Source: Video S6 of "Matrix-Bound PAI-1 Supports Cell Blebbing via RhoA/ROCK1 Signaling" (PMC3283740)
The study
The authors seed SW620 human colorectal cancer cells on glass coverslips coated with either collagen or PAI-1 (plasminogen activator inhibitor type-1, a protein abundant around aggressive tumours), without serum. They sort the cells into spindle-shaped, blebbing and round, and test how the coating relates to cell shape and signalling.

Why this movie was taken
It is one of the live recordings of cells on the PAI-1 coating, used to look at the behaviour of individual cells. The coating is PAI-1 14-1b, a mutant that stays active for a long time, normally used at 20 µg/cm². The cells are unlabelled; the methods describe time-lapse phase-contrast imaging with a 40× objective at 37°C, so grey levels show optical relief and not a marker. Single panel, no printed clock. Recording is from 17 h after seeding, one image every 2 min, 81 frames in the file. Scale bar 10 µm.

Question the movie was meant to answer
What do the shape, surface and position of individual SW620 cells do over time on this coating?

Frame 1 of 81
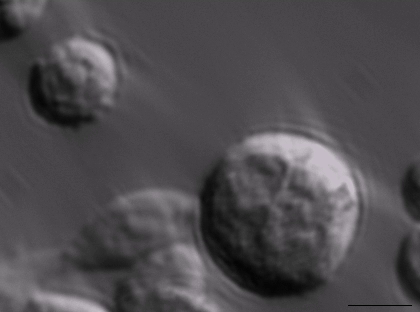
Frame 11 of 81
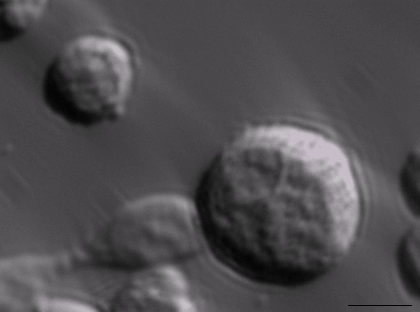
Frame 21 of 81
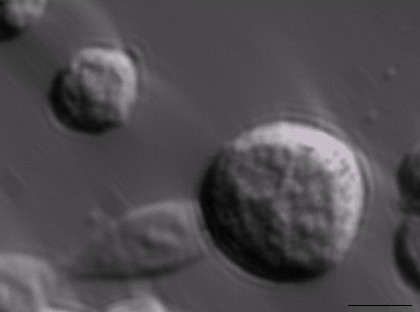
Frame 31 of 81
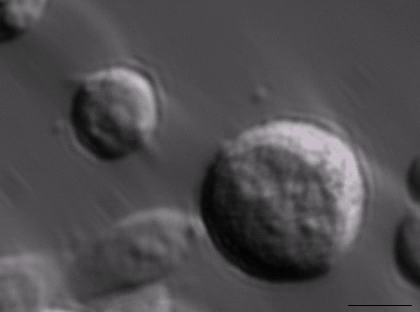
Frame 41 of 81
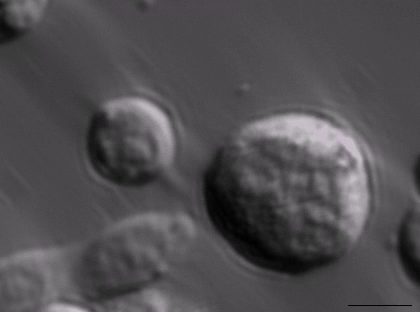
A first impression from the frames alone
Mobile dark specks and short rods inside the large body keep rearranging throughout the movie. Seen: small dark specks, some rod-like and roughly 2 µm long (for example frames 10, 28, 37, 53), sit in the bright peripheral zone. They regroup in almost every sampled frame: clustered at 5, scattered at 11, a single clear rod at 28, a clump at 39-44, dispersed at 46, then gathered near the side that meets the neighbour at 60-71. Over the same intervals the coarse internal seam moves much less relative to the body. No earlier note describes these specks. Inference: the peripheral compartment is fluid enough for particles to move, as in a vacuole, a fluid lumen or loose cytoplasm. The particles could be mitochondria, lysosomes, debris in a lumen or vacuole, or intracellular bacteria. The rod shape does not identify them. The bright relief zone may show specks that exist everywhere, so the confinement is uncertain.

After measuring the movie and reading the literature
Moving specks inside one giant cancer cell
Small dark dots and short rods near one edge of a single unusually large colon cancer cell change places almost completely every two minutes, as freely moving organelles could; what they are, and whether that edge is unusually fluid, cannot be told from this unlabelled movie.

What is missing comes first. This cell was never stained or imaged faster than every two minutes, so neither the identity of the specks nor the kind of motion has been tested.

The observation itself is sound, for one cell. A round SW620 cell about 25 µm across carries dark specks and short rods in its lit NE margin in 64 of 64 measured frames, median four. The rod at frame 28 is about 2.5 x 1.2 µm and tens of grey levels deep. With the body aligned on its interior, the NE margin keeps a correlation of only 0.29 from one frame to the next, against 0.73 in the neighbouring N margin and 0.87 inside. NE is lower than N in 63 of 63 pairs. The stable N margin and interior rule out noise, compression and misalignment.

Is it lighting? Partly. The shadow margin is too dark to judge, and 49 of 64 frames also show a speck in N. Yet at matched grey, NE has two to three times more dark events. At the very brightest level the excess shrinks, and bright fluctuations rise in NE too, so ruffles or focus changes at the surface are not excluded. The specks' median angle moves from 31° early to 18° in frames 49-64, in 14 of 16 late frames, without following the bright zone. That fits the reader's regrouping toward the neighbour; one event proves no link with it.

The likeliest reading is organelles in ordinary cytoplasm, about 70%. Sparser moving dots occur in one cell each of S7 and S8. Published lysosome diffusion, from other cells, implies about 6 µm in two minutes (inference), enough to erase the pattern. So "mobile particles" stands, while a vacuole, lumen or unusually loose cytoplasm is possible but not required.

Results against this reading: the other giant cell, in S1, has a granular zone that keeps 0.96 correlation per frame, and the four S7/S8 cells measured have far fewer dark events. The high mobility thus appears in 1 of 2 giant cells. S1 differs in time, focus and zone, so this weakens rather than decides. Bacteria are unlikely, with antibiotics present and no growth, but untested.

The paper does not discuss the specks in the passages read; Fig. 5D prints them unmarked, and Figs 1, S2 and S3 show no organelles. Unlabelled organelle movement is well known, and images alone do not identify it. This is a correct observation of a probably ordinary process.

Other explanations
1) Unusually fluid compartment (vacuole, lumen, or loose/dying cytoplasm) with passive debris: about 15%. For: 63 of 63 pairs faster than the neighbouring N rim, stable granules in the S1 giant cell. Against: no vacuole boundary seen in the frames viewed; published organelle motion suffices. Untested: time resolution below 2 min, dextran. 2) Cortical folds, ruffles or surface debris seen face-on, or focus flicker on a curved edge: about 10%. For: bright and dark events both rise in NE. Against: density falls from 15% to 6% toward the outline; the N rim with a similar slope is stable. No z-stack of this cell, so not excluded. 3) Intracellular bacteria: about 3%. For: one rod of 2.5 x 1.2 µm. Against: penicillin/streptomycin in the medium, no growth in dark area (211-261 px per frame over blocks). Untested by DNA. 4) Noise, compression, fixed pattern or misalignment: under 2%; rejected by the N rim and interior controls and by absence of duplicate frames in this movie. 5) Specks everywhere, seen only where bright: true in part (49 of 64 frames have one in N; shadow unreadable), but does not give the NE/N difference at matched grey.

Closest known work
Nearest opened: PMC12914761 (passages): label-free phase imaging of living cells shows mitochondria, endosome/lysosome-like structures (mean 0.18 µm²) and lipid droplets, and says identity from such images alone is a substantial challenge. Same: unlabelled mobile structures of about this scale. Differs: fluorescent confirmation, subsecond imaging. PMC3908945 (passages): lysosomes diffuse at 0.071 µm²/s on average and run at about 0.6 µm/s; labelled, other cells, 0.3 s sampling. PMC6922317 (passages): label-free lipid droplets and mitochondria by refractive index. Not opened, abstracts only: PMC9957731 (polyploid giant cancer cells), PMC4038436 (moving microparticles in banana cells read as bacteria). Left as new: only the one-cell description of a one-sided, rapidly reshuffling speck population in a giant SW620 cell on PAI-1; no such description was met in 7 searches, which cover titles and abstracts only.

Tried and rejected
Fixed pattern, compression and misalignment. Pure brightness effect. Rigid motion of the rim: best-shift search raised the lag-1 value only to 0.40-0.46, and to 0.25 even at lag 30, so some gain is chance. Linking single specks was not attempted; no speed or MSD is claimed. The zone test in S7, S8 and the main small cell is only rough: smaller, elongated or blebbing cells, and lag-1 values of 0.24-0.73 in their rims show imperfect alignment; the small cell's 6.3% dark events are not counted as specks, but they show that a blebbing surface can produce such a signal. S1 has one near-duplicate frame. My earlier wording that the S1 granules supported ordinary motion was too favourable: measured, they are stable.

